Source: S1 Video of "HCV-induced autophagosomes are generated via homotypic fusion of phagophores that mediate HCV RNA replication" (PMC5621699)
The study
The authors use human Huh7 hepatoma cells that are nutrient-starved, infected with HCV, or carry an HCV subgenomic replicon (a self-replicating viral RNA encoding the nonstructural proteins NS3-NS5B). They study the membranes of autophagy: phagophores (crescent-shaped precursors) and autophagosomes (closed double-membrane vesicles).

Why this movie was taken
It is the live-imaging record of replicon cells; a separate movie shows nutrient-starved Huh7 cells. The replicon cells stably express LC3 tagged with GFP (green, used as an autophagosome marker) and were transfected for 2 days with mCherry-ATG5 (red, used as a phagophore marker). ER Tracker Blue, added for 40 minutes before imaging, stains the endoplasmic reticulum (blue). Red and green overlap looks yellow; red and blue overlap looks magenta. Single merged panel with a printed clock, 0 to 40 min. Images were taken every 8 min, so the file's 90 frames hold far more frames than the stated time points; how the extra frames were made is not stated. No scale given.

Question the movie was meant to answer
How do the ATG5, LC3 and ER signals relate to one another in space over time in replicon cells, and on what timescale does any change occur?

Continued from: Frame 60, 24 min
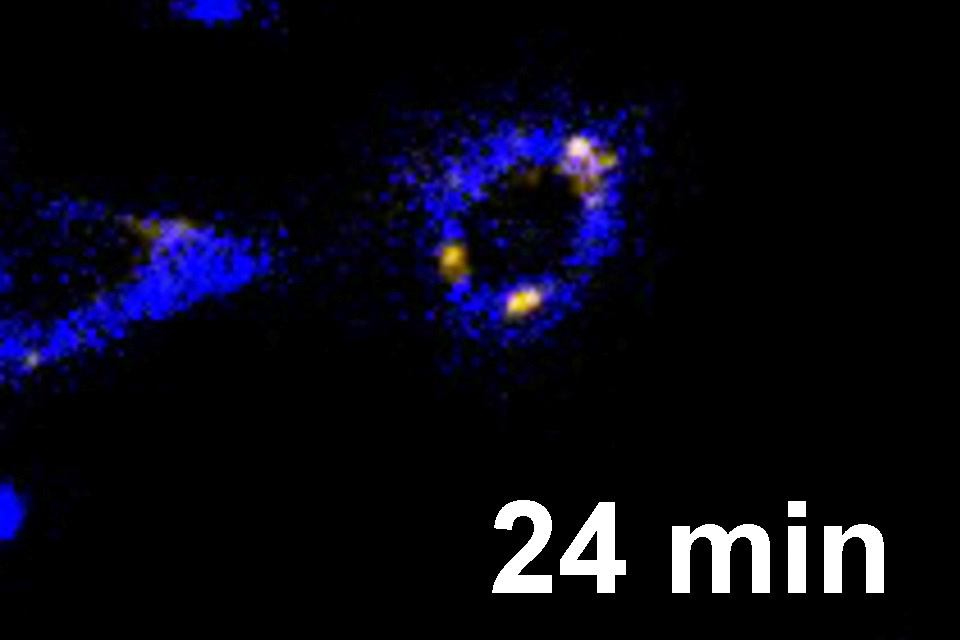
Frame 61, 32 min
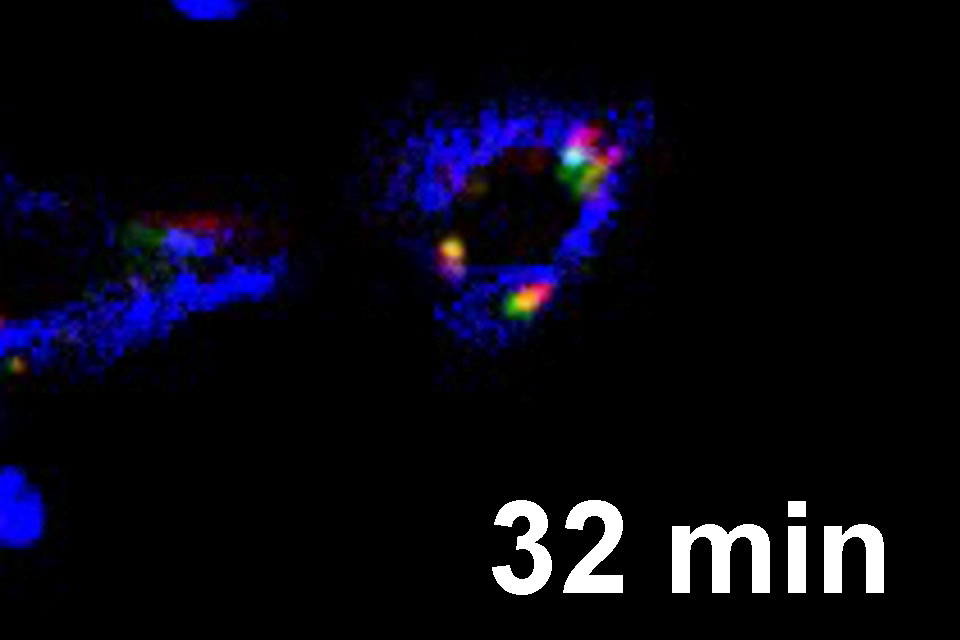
The ATG5 foci persist at all three perinuclear sites at 32 min, so none shows an unambiguous handover to LC3 alone. ATG5 and LC3 have nevertheless come apart in places. The elongated focus grades from LC3 through both proteins to ATG5, while the large site has LC3-rich parts, one overlapping ER Tracker, beside ATG5/ER patches. If real, this could be LC3 membrane losing ATG5, or several phagophores at different stages.

However, LC3 again lies to the same side of ATG5 at both sites and in the neighbouring cell, as at 8 min, and the spacing is similar at both main-cell sites. The flank focus keeps them largely together, which argues against a single fixed offset, but movement between exposures remains likely.

The ER pattern is that of 8 min again, down to its fine grain and the same abrupt straight edge, although the 24 min pattern in between was different. A living ER would not revert like this, so the 8 min ER image has probably been shown again. The ATG5/ER overlap that seems to return at the flank focus, and the ER overlap of the LC3-rich part, therefore do not report contact at 32 min.

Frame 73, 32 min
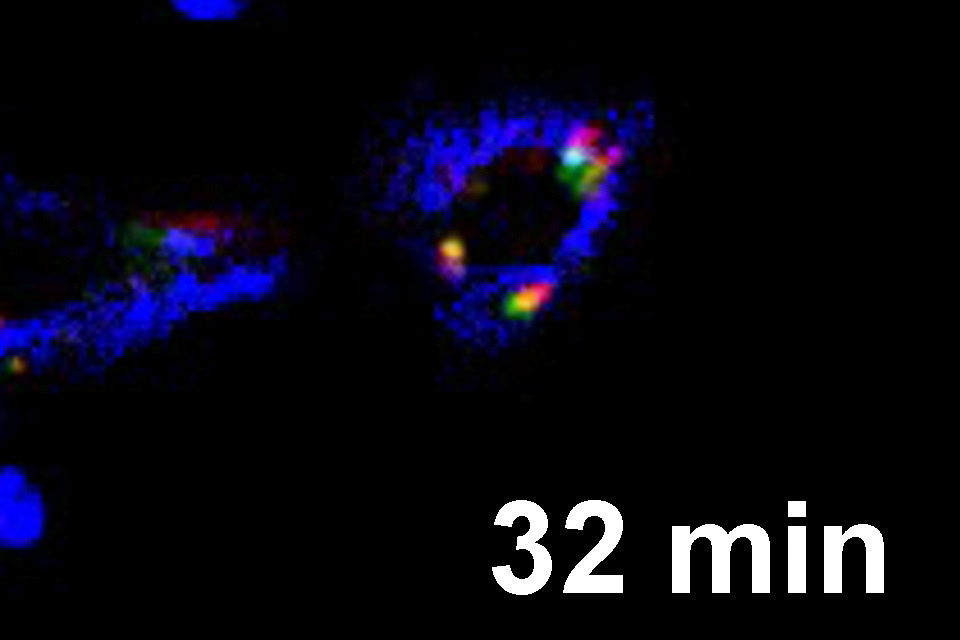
The replicon cell has not visibly changed: all three perinuclear sites keep the same arrangement of ATG5, LC3 and ER signal. The clock still reads 32 min, so this is almost certainly the same acquisition held on screen and says nothing about how quickly LC3 and ATG5 came apart.

The large site offers the best test of that separation. Its LC3-rich part still holds some ATG5, and ATG5-rich patches lie just beside it. Either LC3 membrane is losing ATG5, or much of one signal has been displaced sideways by movement between exposures; the similar displacement at the elongated focus favours the second. The ER overlap of these parts cannot decide between them, because the ER shown is probably the 8 min image. If the signals were displaced, the two proteins should coincide again in a well-aligned later acquisition. LC3 remaining there without ATG5 nearby would favour a real handover.

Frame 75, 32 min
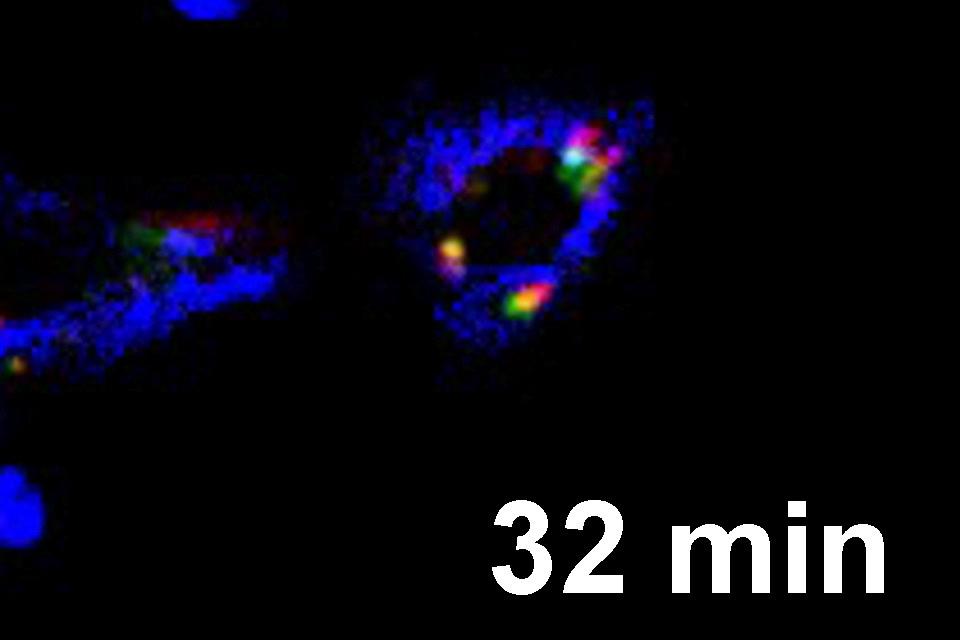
The replicon cell has not visibly changed: all three perinuclear sites keep the same ATG5, LC3 and ER arrangement. The clock still reads 32 min, so this is almost certainly the same acquisition held on screen and cannot show whether ATG5 is leaving LC3-positive membrane.

Away from the main sites, the cell has a faint spot with both ATG5 and LC3 on the nuclear side of its ER, and a dimmer patch nearby with ATG5 but little visible LC3. The patch could be a phagophore that has not yet gained much LC3, which would mean that new sites still start while the older ones keep ATG5. It is equally likely to be weak signal with its LC3 below the display range, or ATG5 displaced by the same movement suspected at the larger sites. Gain of LC3 there at 40 min would support a new phagophore.

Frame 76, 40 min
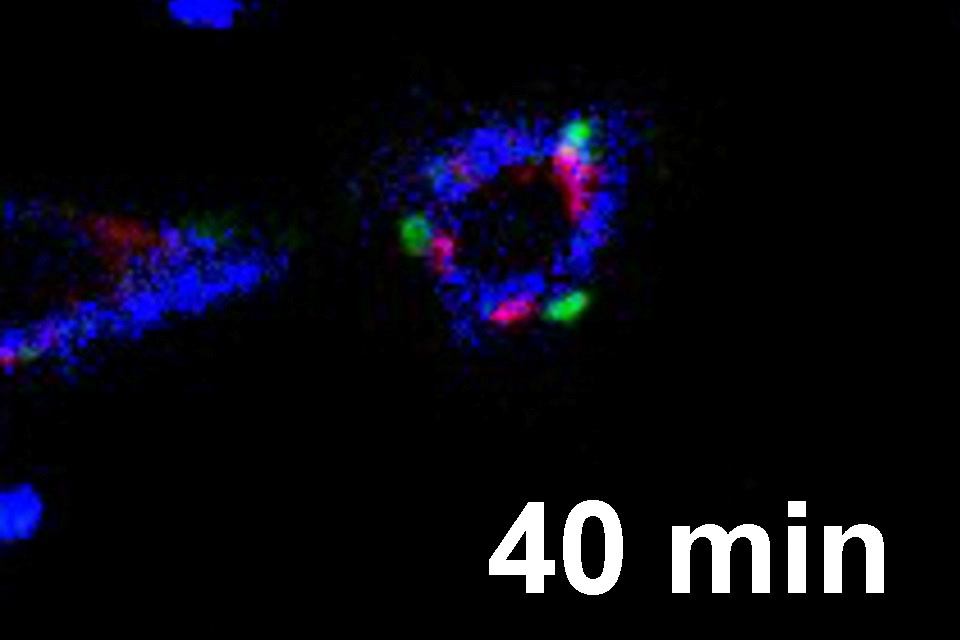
The LC3 bodies and ATG5 foci now lie apart, fully at the flank and elongated foci and partly at the large site, where they still meet. This is what maturing autophagosomes leaving ATG5 behind could look like. Each fully separated body carries almost none of the other marker. The gap between centres is about a quarter of the nuclear width at the flank focus and half at the elongated one. Directions differ between sites, so neither a single channel offset nor rigid cell movement explains it, although independent movement between exposures could.

Some features fit simple maturation poorly. At the elongated focus ATG5 and LC3 have moved opposite ways, and each keeps the size and form of the shared focus. ATG5 normally disperses from membrane that keeps LC3, rather than remaining as an equal body beside it.

The ER repeats the 0 min pattern in fine detail, and faint LC3 signal away from the main foci also resembles 0 min more than any time between. Parts of the 0 min acquisition have therefore probably been shown again. Contact of either marker with the ER at 40 min is unknown, and the date of the separation is insecure. Leaving the ER is not required for maturation: in starved fibroblasts 92% of closed autophagosomes still touched it (PMC10511054). The faint ATG5 patch beside the nucleus gained no clear LC3.

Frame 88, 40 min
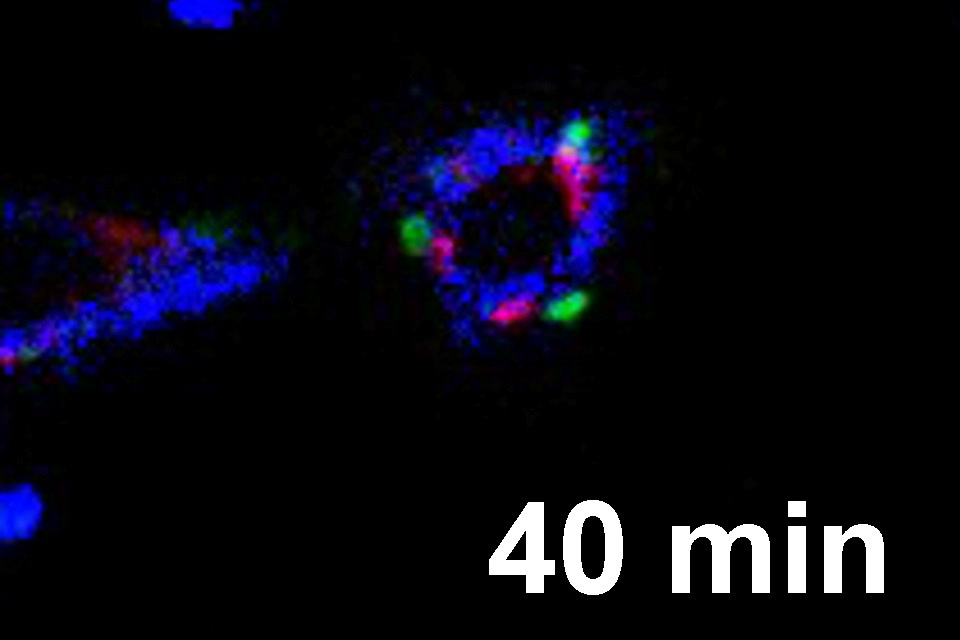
The replicon cell has not visibly changed: LC3 bodies still lie apart from ATG5 at the flank and elongated foci, and still meet ATG5 at the large site. The clock still reads 40 min, so this is almost certainly the same acquisition held on screen and cannot show whether the separation lasts.

The size of the LC3 bodies does limit what the separation means. The flank body is about a quarter to a third as wide as the nuclear space. If that nucleus is around 10 µm across, as is common in hepatoma cells, the body would be roughly 2.5-3 µm, whereas autophagosomes in starved fibroblasts ranged from about 0.2 to 1.7 µm, with a median near 0.4 µm (PMC10511054). Even allowing for blur, each body is probably not one vesicle. It could be a cluster of autophagosomes, or LC3 gathered on an aggregate; the ATG5 foci have had similar dimensions since 0 min. The site-by-site change is therefore better read as a shift in a population or mass of material, which makes successive rounds of formation hard to exclude.

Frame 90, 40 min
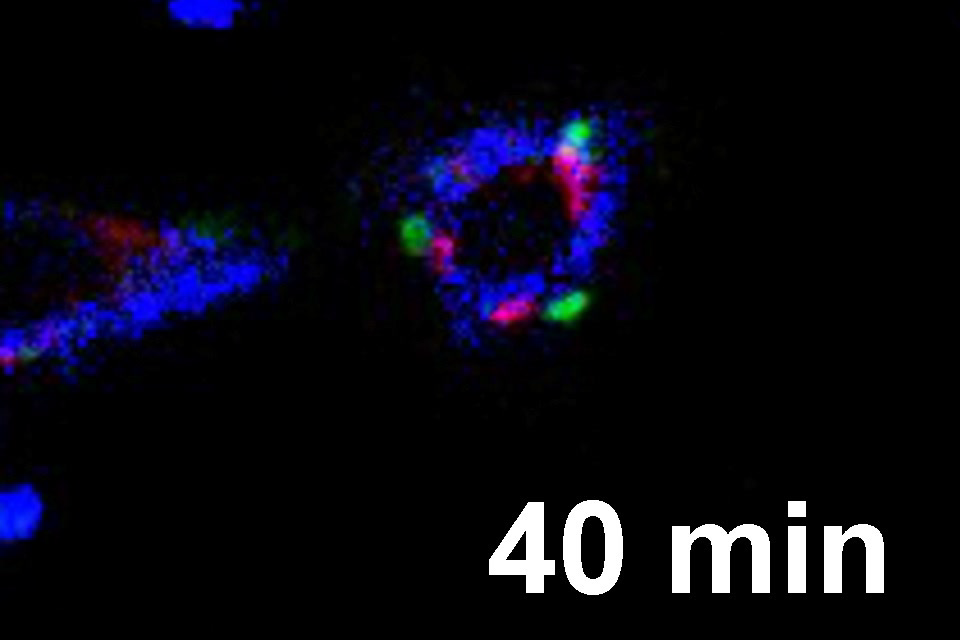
The replicon cell has not visibly changed: LC3 bodies still lie apart from ATG5 at two sites and meet it at the large site. The clock still reads 40 min, so this is almost certainly the same acquisition held on screen.

Across the displayed time points, two ATG5 foci start with little LC3, LC3 is present by 8 min, and clear separation appears only at 40 min. This order resembles phagophores recruiting LC3 and maturing into autophagosomes. However, the ATG5 foci were already present when the movie began, so their origin at the ER was not seen. The full overlap at 16 and 24 min extends to faint background signal, and the separation was seen only once. The ER shows just three patterns, one shared by 0, 16 and 40 min, one by 8 and 32 min, and one at 24 min, so changes in ER contact cannot be followed and the timing is insecure. Delayed maturation, successive rounds and persistent ATG5 aggregates all remain possible.

The LC3 bodies still fluoresce, and GFP dims in acid, so many probably have not become acidic autolysosomes. The movie does not show their later fate.

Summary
In this hepatoma cell, HCV replicon RNA directs synthesis of proteins known from other work to remodel the ER and stimulate autophagy. At ER-associated phagophores, the ATG5 complex helps attach LC3 to membrane; as they mature and close, ATG5 normally leaves while some LC3 remains.

At 0 min, two ATG5 foci overlapped the perinuclear ER with little LC3, while a third site had both proteins. LC3 was present at the first two by 8 min. ATG5 and LC3 coincided at 16 and 24 min, came partly apart at two sites at 32 min, and at 40 min lay fully apart at two sites while still meeting at the third. The displayed order resembles phagophores recruiting LC3 and giving rise to autophagosomes. It does not show where the foci arose, whether each site matured slowly, made several autophagosomes in succession or was a protein aggregate, or whether any membrane closed.

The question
Only partly answered. As displayed, LC3 joins ATG5 within 8 min, overlaps it most at 16-24 min and separates most clearly between 32 and 40 min.

The relation to the ER over time is not answered. The ER has only three patterns: one at 0, 16 and 40 min, one at 8 and 32 min, and one at 24 min. Within each group the match extends to fine grain, while ATG5 foci shift over it, so the same ER images have almost certainly been shown again. Faint ATG5 and LC3 signal partly repeats in the same groups, which makes the timing insecure.

The ATG5-LC3 relation has limits too. The 8 min separation has the same direction and size at all three sites in the main cell, as displacement between exposures would give. At 16 and 24 min LC3 is about three-quarters of ATG5 everywhere, even in faint background, so crosstalk or a shared signal could mimic overlap. The 40 min separation differs in direction between sites and is the strongest sign of distinct bodies, but it was seen once. The companion movie of starved cells shows the same order within 10 min, which would suggest slower progress in replicon cells; its ER is also unchanged throughout, and one movie of each cannot establish a difference in rate.

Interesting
1. ATG5 foci persist at all three sites, the compact ones with nearly constant size and shape. They could be reusable formation sites, stalled phagophores or aggregates of overexpressed protein. I am fairly sure they persist as displayed, but unsure why. Photoconverting endogenously tagged ATG5 and imaging every few seconds would distinguish retention from replacement.

2. LC3 and ATG5 separate as whole bodies. At the elongated focus they move opposite ways, and LC3 lies about half a nuclear width from ATG5. Maturation would more simply let ATG5 disperse while LC3 stays on the membrane. Splitting of a mixed cluster is possible, and movement between exposures or a display artefact could imitate it; my confidence that it is biological is low. Simultaneous-channel 3D imaging of many cells, with the original unprocessed images, would test it.

3. The final LC3 bodies look too large for single autophagosomes, if the nucleus is about 10 µm wide, and they still fluoresce. They may be clusters that have not acidified. In other work, replicon cells mature autophagosomes inefficiently because NS4B induces Rubicon, which restrains lysosome fusion (PMC4373777). A cluster or aggregate is likely; a fusion delay in this cell is speculative. Correlative electron microscopy, and a tandem pH-sensitive LC3 reporter with and without Rubicon, would test each part.

